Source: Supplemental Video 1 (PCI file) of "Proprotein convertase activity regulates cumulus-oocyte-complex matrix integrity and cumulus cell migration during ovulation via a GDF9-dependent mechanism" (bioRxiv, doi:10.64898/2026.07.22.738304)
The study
The authors culture mouse ovarian follicles and isolated cumulus-oocyte complexes (COCs: an oocyte surrounded by cumulus cells) with or without PCI, an inhibitor of all proprotein convertases (enzymes that cut other proteins), and examine the complexes and their cells.

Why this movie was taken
It follows isolated COCs from CD-1 mice during in vitro maturation in an EmbryoScope+ time-lapse incubator, in medium with serum and EGF that promotes COC expansion. Going by the file name, all 16 wells contain PCI, present from the start; the dose is not printed (10 µM is the study's standard, but other doses were also tested). Control COCs are not in this file. Layout: 4 x 4 panels, Wells 1 to 16, one COC per round microwell. Brightfield under red LED light, no fluorescent marker. The clock in each panel runs from about 0.1 to 16.4 h; images were taken about every 10 min, 85 frames. No scale bar.

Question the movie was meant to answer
How do the COC and its cumulus cells change in shape, size and position during culture with PCI, and when?

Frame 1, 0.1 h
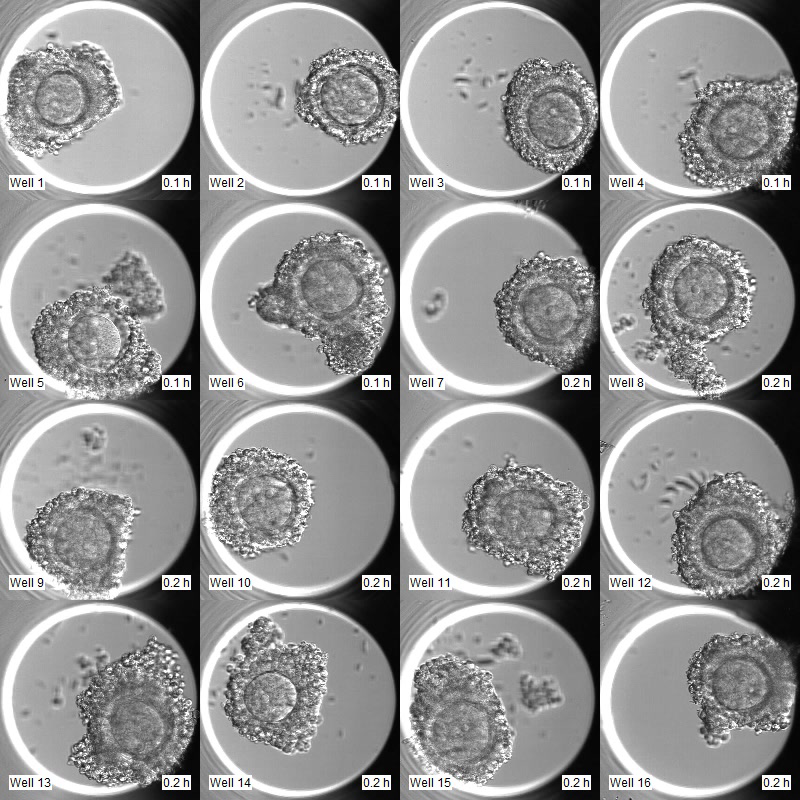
Each well holds one cumulus-oocyte complex: a large oocyte inside its zona pellucida, wrapped in several layers of small somatic cumulus cells. In other work, cumulus cells reach through the zona with fine projections and couple to the oocyte by gap junctions, supplying metabolites and the cGMP that helps hold it in meiotic arrest. After the ovulatory signal, EGF-receptor signalling, enabled by oocyte factors such as GDF9 and BMP15, switches on *Has2* and related genes. The cumulus cells then secrete hyaluronan, which serum-derived heavy chains help crosslink, and the swelling matrix pushes them apart over many hours.

Here EGF is supplied directly, so convertase-dependent release of the cell's own EGF-like ligands is partly bypassed. PCI instead tests other steps, possibly maturation of GDF9/BMP15, adhesion proteins or matrix-remodelling proteases.

At 0.1–0.2 h the complexes are still unexpanded: refractile, rounded cumulus cells pack tightly against one another and the zona, with no clear matrix-filled gaps. Mass varies, from the thin coat in Well 2 to the lobed one in Well 6, and loose clumps in Wells 5 and 15 are probably cells detached during isolation. The oocytes in Wells 1, 2, 3 and 8 each contain a small round body, best read as the nucleolus of an intact germinal vesicle, and Well 7 shows a fainter one, so meiosis has probably not yet resumed. PCI has had little time to act, so this is effectively the baseline.

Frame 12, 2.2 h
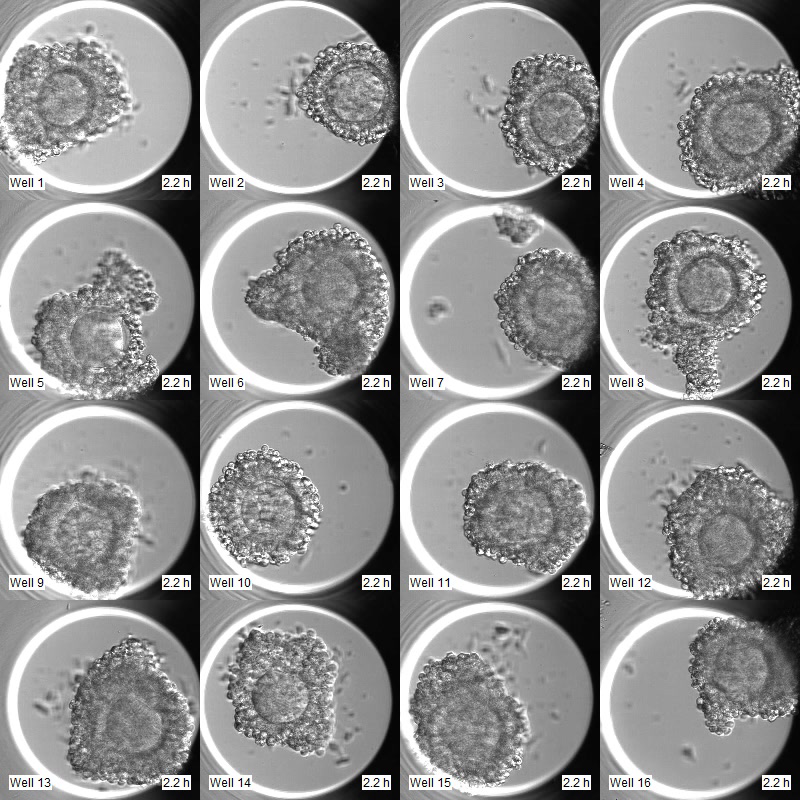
Two things happen in the first two hours: the oocytes appear to resume meiosis, and the cumulus cells consolidate rather than expand. The nucleolus-like body disappears from Well 2's oocyte after 0.4 h, from Well 1's after 0.6 h, and from Wells 3 and 8 between about 1.0 and 1.2 h, while the oocyte outlines stay clear. That fits germinal vesicle breakdown, which takes about 0.9 h in untreated, denuded mouse oocytes [PMC9562117], although a slight focus change could hide the body in some wells. PCI therefore probably does not hold the oocytes in arrest.

The cumulus cells still grip one another and pull irregular lobes into a more continuous mass. Well 5's clump is bridged to the coat by about 1 h. In Well 15 one clump touches the coat by 0.6 h and has merged by about 1.4 h, while the other loosens into separate, elongated cells, so these are adhesive, apparently living cells. In Well 14 the side lobe is drawn into the body, and the notch beside Well 6's small lobe fills in. Wells 8 and 16 keep their outgrowths.

Cadherin adhesion and actomyosin tension probably drive this rounding; adhesion already on the cell surface would not need fresh convertase processing. Wells 1, 10 and 14 broaden slightly, but no wide matrix-filled gaps open. Hyaluronan-driven expansion normally takes many hours, so its absence at 2.2 h cannot be attributed to PCI.

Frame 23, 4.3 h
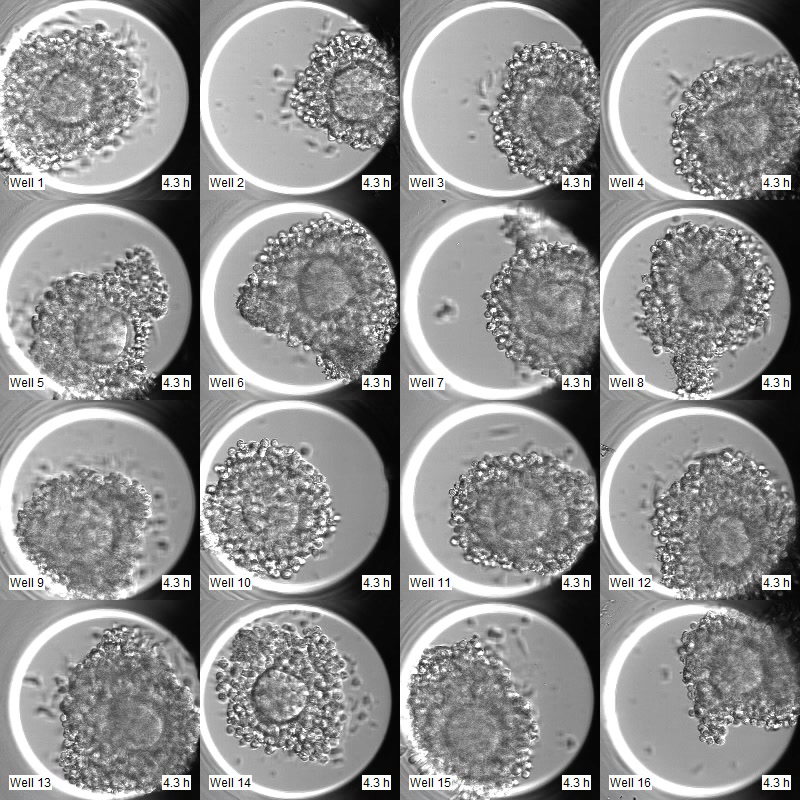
The cumulus cells have moved from consolidating to loosening: this looks like early expansion, beginning despite PCI. From about 2.6 h the complexes widen gradually, and previously packed cells become separately visible, rounded and spaced by narrow gaps. This is clearest in Wells 1, 10 and 14, with the outer layers leading in Wells 6 and 11. The body of Well 6 swells into its concave flank, and in Well 7 the growing margin meets the previously separate clump.

Newly secreted hyaluronan is the likely driver; in other work, mouse cumulus cells switch on *Has2* within a few hours of EGF-receptor stimulation. Weakened junctions or cell rounding could contribute, and brightfield does not show the matrix itself.

The response is uneven. Well 6's dense side lobe and Well 8's stalk stay compact, perhaps because those cells are unhealthy or too far from oocyte factors. Untreated complexes in the parallel control movie loosen over these same hours, so PCI has not blocked the onset or delayed it grossly. The complexes differ too much in starting size, and overlap the well walls too much, for a modest slowing to be measured. The coat now obscures meiotic stages after germinal vesicle breakdown.

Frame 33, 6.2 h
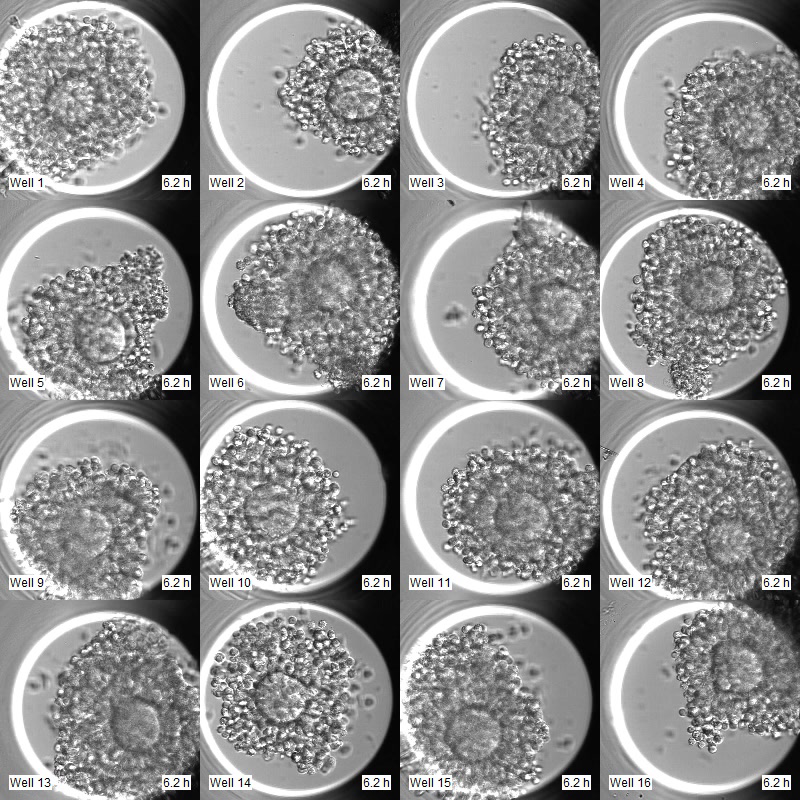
The cumulus cells are now expanding through deeper layers, not just at the rim. In Wells 3, 7 and 12, the dense interior gradually resolves into separate, rounded cells, while the margin in Well 7 creeps outward and Well 6's body fills more of its well. The oocytes do not enlarge noticeably, so growth comes from wider cumulus spacing. The gradual pace fits continuing hyaluronan secretion and swelling; a focus shift may add to the sharper oocyte outlines.

Most cells spread as a connected coat rather than scattering, which suggests a cohesive matrix or remaining contacts. Serum already supplies the heavy chains, and the oocytes may hold GDF9 processed before PCI was added, which could let expansion proceed.

The dense side lobe in Well 6 and stalk in Well 8 remain compact, and Well 9's interior lags. PCI thus permits sustained expansion, though its final extent and meiotic progress remain unknown.

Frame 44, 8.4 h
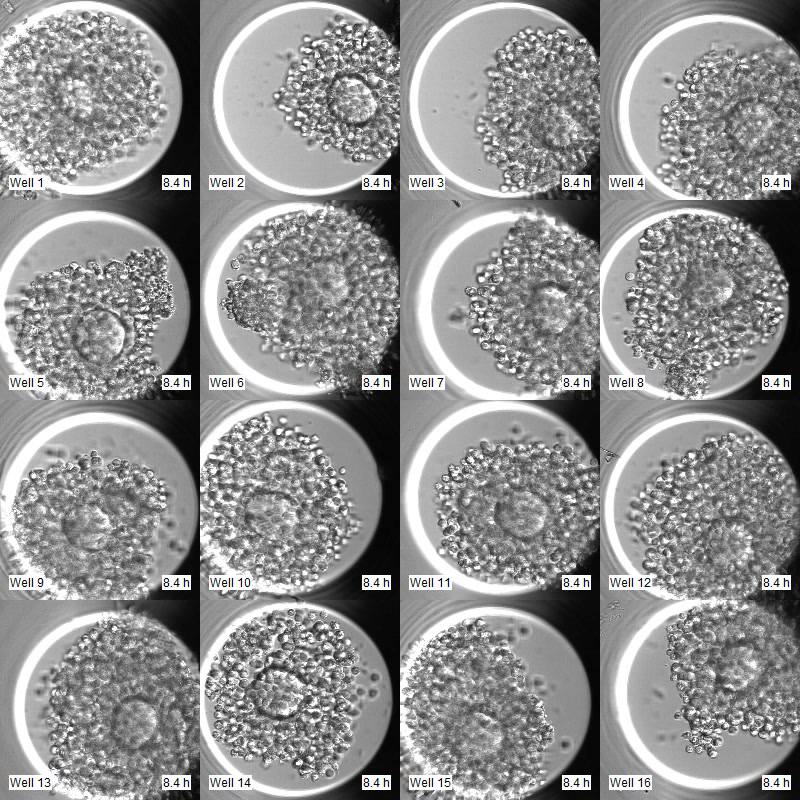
The cumulus cells are still expanding, but gradually and without a burst. Cells inside the coats are separating further: in Well 14, clear cell-free pockets open between rounded cells beside the oocyte, and the mass spreads closer to the well wall. Wells 6 and 8 also broaden, and Well 7's margin fills out around its upper clump. Continuing hyaluronan swelling is the likely cause, although a change in focal plane contributes to the sharper cells and oocyte outlines.

The coats mostly stay connected, with only occasional cells standing off the edge, as beside Well 6's lobe. This fits a matrix that holds cells together while spacing them, though brightfield cannot show whether its crosslinking is normal.

The dense, granular lobes in Wells 5 and 6 hardly loosen, and Well 8's stalk stays compact as the neighbouring coat widens around it. Such local differences under the same PCI exposure point to cell condition or oocyte proximity. No polar body can be identified with confidence, so meiotic progress remains unknown.

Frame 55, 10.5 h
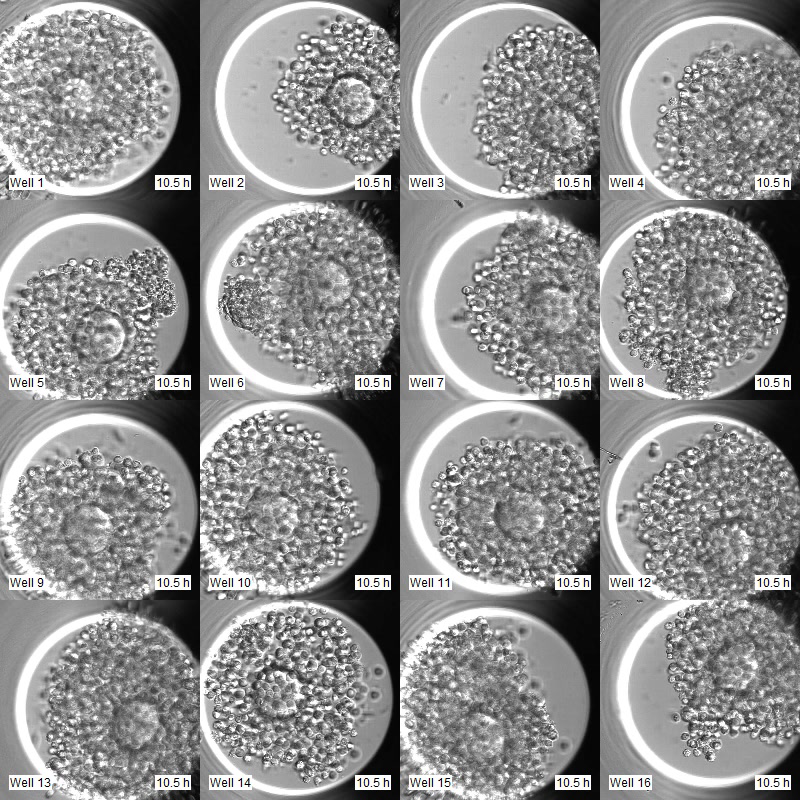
The cumulus coats are still loosening, but outward expansion has become slow. Margins in Wells 7, 12 and 13 creep outward only slightly, while rounded cells keep spacing out within the coats, as in Wells 8 and 10. In Well 14 the cells are now more evenly distributed and the open pockets beside the oocyte are no longer distinct, so these were either transient or visible only at that focal plane.

Hyaluronan output may be falling, or the crosslinked matrix and remaining cell contacts may be resisting further swelling. The well wall may confine the largest complexes, but Well 2's margin hardly advances despite free space beside it, so crowding is not the whole explanation. Slowing at this age is not itself evidence of a PCI effect.

Well 6's side lobe becomes darker and more sharply set off from the loosened body, and Well 5's stays granular and compact. Those cells probably respond poorly or are deteriorating. The oocytes keep their size, with no clear polar body.

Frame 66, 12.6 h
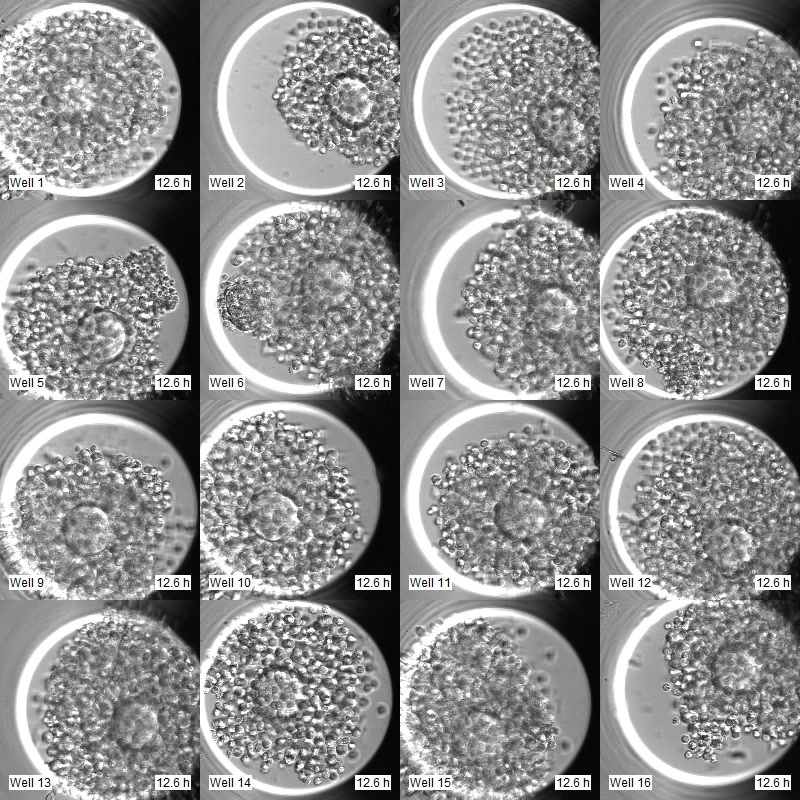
The cumulus coats had nearly stopped growing, and some now begin to lose their edge: cells leave the margin much faster than expansion normally proceeds. In Well 3 a faint fringe appears from about 11.1 h and becomes a broad band of evenly spaced, separate cells by 12.6 h, its front advancing at roughly 30 µm/h, if the wells are about 250 µm across. Ordinary mouse cumulus expansion averages about 0.09 µm/min (5 µm/h) and is slowing by this age [PMC9562117]. Well 12 follows at 12.2–12.6 h, with smaller fringes in Wells 4 and 8.

This does not look like more of the same swelling. In the parallel untreated wells, coats with free space beside them hold their margins at this age. A matrix that no longer binds the cells together is the likeliest reading: hyaluronan can still be made, but if it is poorly crosslinked the coat yields and its cells spill out. In other work, PTX3-deficient mouse complexes make hyaluronan at a normal rate but release it instead of organising it into a matrix [PMC6283082].

The fringe cells are outside the focal plane and blur like loose cells on the well floor, so they are probably low. Slumping and active crawling both remain possible.

The onset is uneven. Wells 2 and 16 have hardly changed, and the dense lobes in Wells 5 and 6 and Well 8's stalk persist. No polar body is identifiable.

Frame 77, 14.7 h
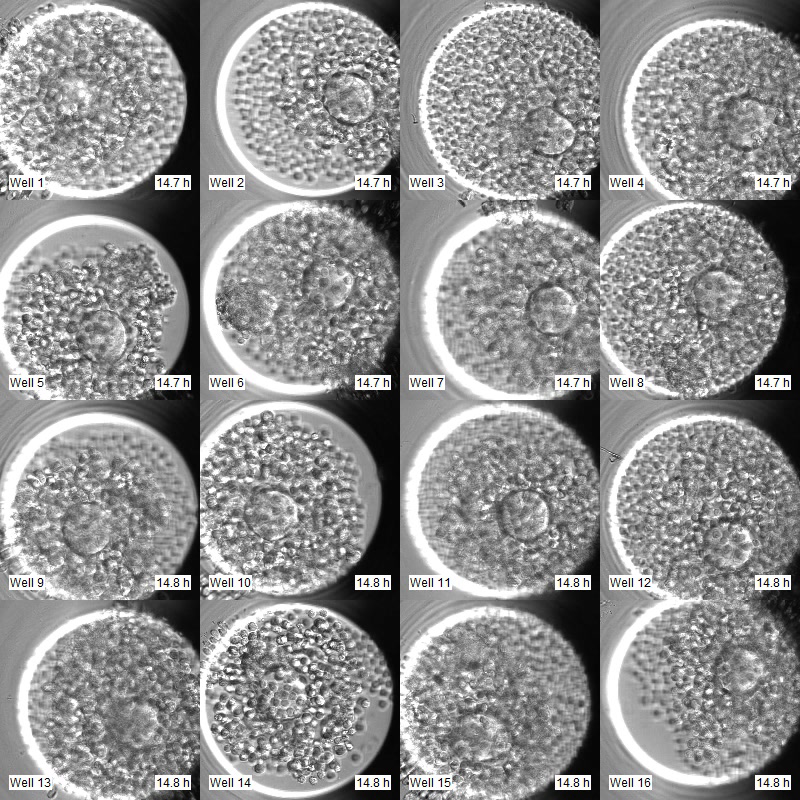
The cumulus coats are now coming apart in nearly every well: the loss of margin first seen in Wells 3 and 12 has become general but staggered. Those two wells fill first. Wells 2, 7, 11 and 15 have fringes by 13.4 h, and Well 16 starts along its lower edge at about 13.6 h. Well 2's front, almost still for hours, crosses the remaining free space between about 13.4 and 14.7 h, again near 30 µm/h. Well 8's stalk is no longer distinct. Wells 5 and 10 spread least.

The change is internal as well as at the edge. Cells within the coats rearrange faster than they did at 8–10 h, and in Wells 2, 3 and 7 the rounded cells overlying the oocyte thin out, so its outline becomes smoother and sharper. The oocyte keeps its size while its coat flattens around it.

In other work, mouse expansion is fastest in the first 8 h and then slows [PMC9562117], and the parallel untreated coats remain almost static through these hours. Late acceleration is therefore not a normal expansion peak. It fits a coat whose matrix has lost cohesion, so that cells once held at fixed spacing slump or move out individually. Altered cell adhesion or migration could contribute, since brightfield shows neither matrix nor protrusions. Rounded, regularly spaced fringe cells favour passive spread but do not exclude crawling.

No polar body is identifiable.

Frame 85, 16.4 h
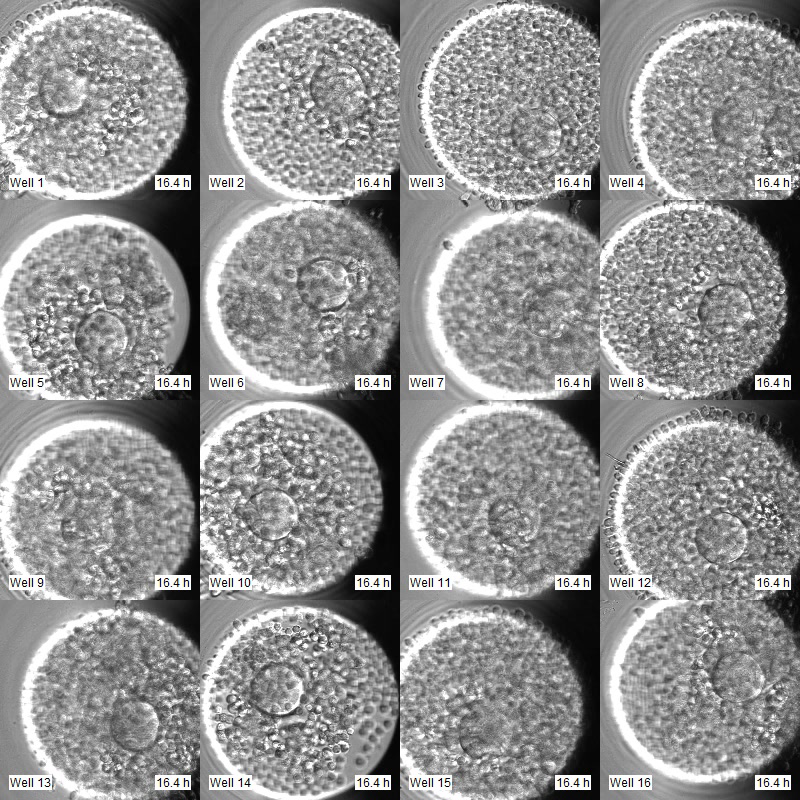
The cumulus coats have lost their margins: separated cells cover nearly every well floor-to-rim and a single row crosses several rims. In Well 12 a few cells appear beyond the lip at about 15.0–15.2 h and a nearly continuous row of rounded, evenly spaced cells follows by 16.4 h; Wells 3, 4, 13 and 15 show similar rows. These cells lie in focus with debris on the shoulder, above the earlier blurred fringes, so the coat is spreading at more than one level. Whether cells are pushed over the rim or crawl out cannot be told. Large coats already overlapped the wall on one side hours earlier; what is new is the thin row around the exposed rim.

The late wells catch up: out-of-focus cells cover Well 16's bare side by about 15.4 h, and Well 10 nearly fills. Well 5 advances on one side but keeps a gap next to its compact lobe.

The oocytes lose cover and support. In Wells 2, 3, 12 and 16 the rounded cells that lay over the oocyte disperse, leaving a smooth outline, whereas untreated oocytes are still studded with cumulus cells at 15.8 h. Several shift or drop out of focus, as in Wells 7 and 11, as expected if the matrix no longer holds them in place.

Under PCI, then, expansion starts by about 4 h and slows by 10 h much as in untreated wells, but from about 12 h the coat fails to stay together. The matrix was not imaged, and no polar body can be identified.

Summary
Cumulus cells normally respond to EGF-receptor signalling and oocyte factors by secreting hyaluronan, which serum-derived heavy chains and PTX3 crosslink into a swelling, cohesive matrix. At 0.1 h tight coats surrounded each oocyte, several with a visible nucleolus. That body disappeared at 0.4–1.2 h in Wells 1, 2, 3 and 8, consistent with germinal vesicle breakdown. Over the first two hours the coats rounded up and, in Wells 5 and 15, joined nearby loose clumps. From about 2.6 h the cells separated, outer layers often first, and through 8.4 h spacing reached deeper layers. Outward growth almost stopped around 10.5 h. Then a different process began: from about 11–12 h in Wells 3 and 12, and 13–15 h in most others, separate cells streamed from the margins at roughly 30 µm/h in the clearest wells, several times the normal expansion rate. By 16.4 h they filled nearly every well, crossed several rims and left some oocytes thinly covered. The first phase is probably hyaluronan-driven expansion; the second is best read as loss of matrix cohesion, although the matrix was not seen directly.

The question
With PCI, coats change from compact (0.1 h) to loosened (4.3 h), broader with separated cells (8.4 h), nearly static (10.5 h), then dispersed (16.4 h). The control movie supplies the missing comparison. Untreated coats loosen over the same early hours and also slow, but they then hold their margins to 15.8 h, even beside free space (control Wells 6, 8 and 10), and keep cumulus cells over the oocyte. Late rearrangement rises in all 16 PCI wells and in none of the 16 controls. So PCI permits expansion but prevents the expanded coat from staying together. The movies cannot exclude a modest early delay, because starting sizes differ and the wells confine growth. The dose is unconfirmed, and later meiotic stages and matrix quality cannot be read.

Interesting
1. Making the matrix and keeping it together appear separable. The late dispersal recurs in all eight PCI wells of the GDF9-rescue experiment and is absent from its seven PCI + GDF9 wells. Convertase activity may therefore be needed to keep active GDF9 available for late matrix stabilisation; in other work PTX3-deficient coats make hyaluronan but do not organise it [PMC6283082]. I am confident of the dispersal and the rescue, less so of the molecular step. Test by imaging hyaluronan, heavy chains and PTX3 at 8, 12 and 16 h, and by adding GDF9 or PCI only after 8 h.

2. Some lobes resist loosening. Well 5's arises from a loose clump that is bridged to the coat by about 1 h; it stays compact at 12.6 h, as does Well 6's lobe. A clump that joins an untreated complex (control Well 8) also stays granular, so this is probably not a PCI effect. These cells may be dying or poorly reached by oocyte factors. Test with viability dyes and *Has2* in situ hybridization.

3. Dispersing cells form evenly spaced fringes and, at 16.4 h, rows on the rims, clearest in Wells 3 and 12. Slumping, pushing from within and crawling are all possible, perhaps together. Test by tracking nuclei with actin and hyaluronan labels in z-stacks, with and without migration inhibitors.

